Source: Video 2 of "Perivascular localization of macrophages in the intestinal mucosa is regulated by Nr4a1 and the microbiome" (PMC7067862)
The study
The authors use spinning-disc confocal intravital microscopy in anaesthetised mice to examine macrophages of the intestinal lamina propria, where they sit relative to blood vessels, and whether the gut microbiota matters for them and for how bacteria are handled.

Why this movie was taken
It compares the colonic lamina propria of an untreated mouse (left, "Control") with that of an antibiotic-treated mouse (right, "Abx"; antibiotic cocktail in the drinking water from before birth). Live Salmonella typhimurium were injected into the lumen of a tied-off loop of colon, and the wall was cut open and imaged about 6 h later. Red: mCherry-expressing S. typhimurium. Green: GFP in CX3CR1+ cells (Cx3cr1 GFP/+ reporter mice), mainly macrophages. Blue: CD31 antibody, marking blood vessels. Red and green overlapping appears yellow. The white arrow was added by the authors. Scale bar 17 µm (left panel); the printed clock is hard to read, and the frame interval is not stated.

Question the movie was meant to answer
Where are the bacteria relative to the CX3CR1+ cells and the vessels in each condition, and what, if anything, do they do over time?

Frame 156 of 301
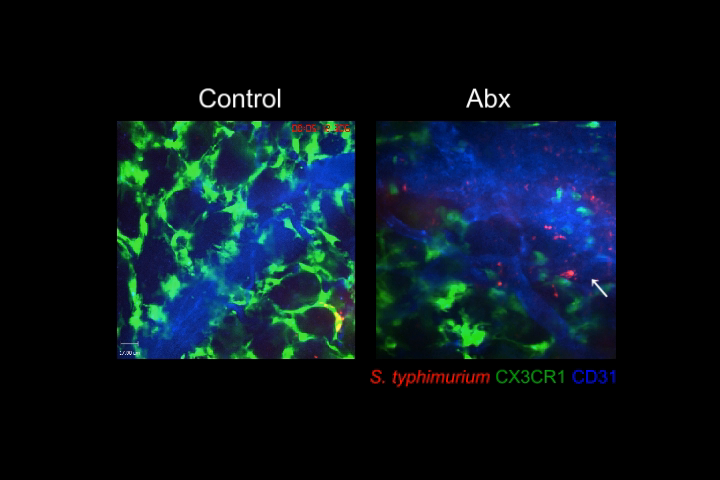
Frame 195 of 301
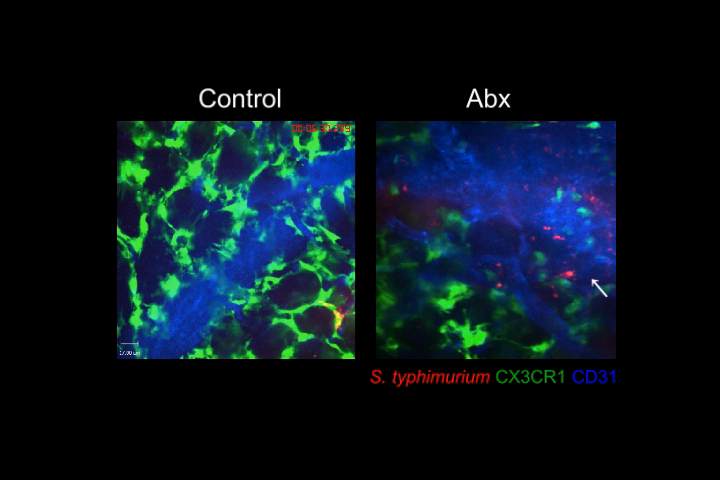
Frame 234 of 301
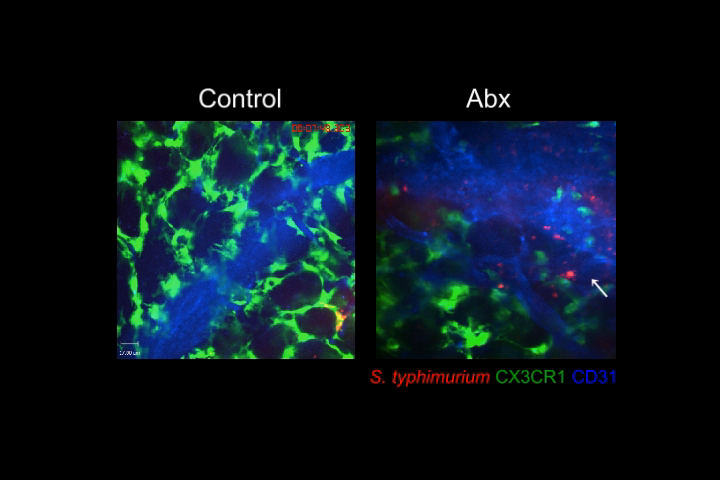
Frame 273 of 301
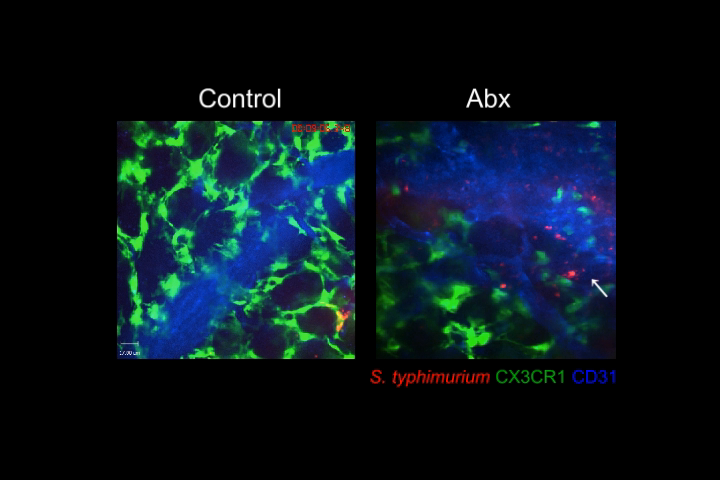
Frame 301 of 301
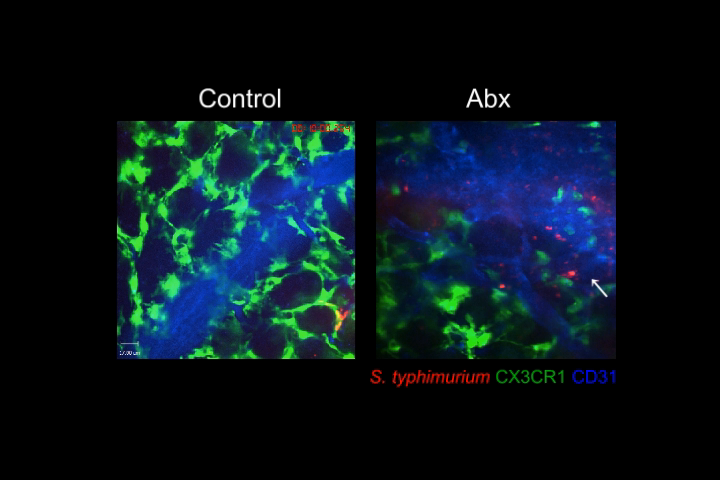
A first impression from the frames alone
A second small mCherry object separates from the same cluster along a similar direction, by pause and step. Seen: the cluster is compact at frame 249, a small dot lies off its upper edge around frames 258-275, it appears farther out near frame 283, and it is absent by 292. Inference: two departures or passages at one spot, about six minutes apart, on a similar bearing suggest a repeated route or source rather than random diffusion. The cluster could be an infected cell releasing bacteria, or a capillary could run beside it. If the cluster is a source, it would be a local focus of dissemination in tissue lacking dense macrophages. Two unrelated bacteria crossing the plane remain possible.

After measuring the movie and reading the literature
Second bacterium leaves the same Salmonella cluster
In one antibiotic-treated mouse, two bacterium-sized red objects appeared minutes apart at the same edge of one Salmonella cluster and then vanished; the paper's own figure already shows the second as its example of bacteria reaching blood, but the passages we read do not mention that the spot was used twice.

In the antibiotic-treated colon a bright clump of Salmonella lies beside a green macrophage. The first reader saw a small red object leave it late in the movie, near where another had been. That is correct, but it is two events at one clump in one mouse. The panel has 51 distinct images, each shown six times. At 250 the clump is compact; at 256 a protrusion joins its right edge; at 262-274 a separate dot sits still; at 280 it is about 8 um farther out; at 286 it is gone.

The earlier object, a rod at 64-88, lay within about 4 px of the same place relative to the clump, with a similar long axis. It was never joined to the clump and did not step, so a shared "pause and step" is not shown. Across the whole field these two are the only strong spots that appear and vanish; the control panel has none. A looser rule adds three weak flickers elsewhere, and 9-25% of synthetic spots were missed. Chance coincidence is unlikely but not excluded. The clump dims by about one object's light as each appears, while other spots do not. Against this, the result varies with aperture, was tested afterwards, and a similar drop occurs at 148 with no object. Depth also shifts slowly through the movie.

The tests that would decide the cause (depth stacks, plasma label, neutrophil label, faster sampling, more mice) cannot be run here. I infer that the second object came off the clump (about 60%) and that both did (about 45%). Arrival from another depth or an unlabelled carrier cell remains open. Entry into flowing blood is untested and looks weak: both objects stayed put for tens of seconds and the strip they crossed is only faintly CD31-positive.

The paper already shows this event. Fig. 5i is the same clump and dot; its 0, 30 and 60 s panels match about frames 250, 268 and 280, with arrows labelled as dissemination to blood. By eye, its 15 s panel matches about frame 58, just before the earlier event, and not its neighbours; this may be a figure-assembly slip, and I could not test it numerically. The text for this experiment, the supplementary figures and the reviewer exchange passages do not mention two events at one site. The nearest other paper opened has Salmonella carried into blood inside macrophages.

What remains new is small: one clump, used twice.

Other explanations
1. Bacteria arriving from another depth and pausing beside the cluster, e.g. adherent in a slow capillary: about 30%. For: sudden appearance and loss; rod never joined to cluster; slow depth change. Against: protrusion at 256, flux drops.
2. An unlabelled moving cell carrying bacteria (e.g. neutrophil): about 15%. For: pause and shift. Untested, no label.
3. Two unrelated passages by chance: about 5%. A second event uniformly placed within 10 px of the first has about 0.5% probability (inference from a 240 x 265 px panel); tissue is not uniform, dim events are missed up to a quarter of the time, so I raise it.
4. Drift, sudden focus change, compression or repeated frames: about 2%. Against: 13-26 SD, neighbours steady at those images, same dot in the independently exported Fig. 5i.

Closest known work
Nearest opened: PMC7067862 (source), same event in Fig. 5i. Left as new: only that a second object used the same edge about six minutes earlier (2 events, 1 cluster).
PMC11021425 (opened, passages): Salmonella enters blood inside migrating CX3CR1+ macrophages; same tissue question, different carrier; the passages read show no in vivo time-lapse of departure from a cluster.
PMC6906443 (opened, passages): colon window imaging of luminal bacteria, no dissemination.
Abstracts only: PMC6901223, PMC3445477 (infected phagocytes re-enter blood); PMC9867732 (S. aureus escape from few phagocyte niches, in vitro/in silico); PMC8437435, PMC6456621 (transmigration hotspots for leukocytes).
Seven searches returned no report of repeated departures from one gut cluster; openly licensed papers only.

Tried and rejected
Artefacts: repeated frames (found, 6x), drift, sudden focus change, bleaching; none makes the dot, although slow depth change is real. First crop missed the cluster. First linking search broke permanent spots into false tracks; replaced by checks. Apparent flicker of a bright spot at left was a window error: it is continuous. My earlier statement that this spot is absent from the 15 s panel was wrong: it is there but dim. No resolved capillary under the path in blue. Fig. 5i could not be matched numerically because the file is not in the sandbox.

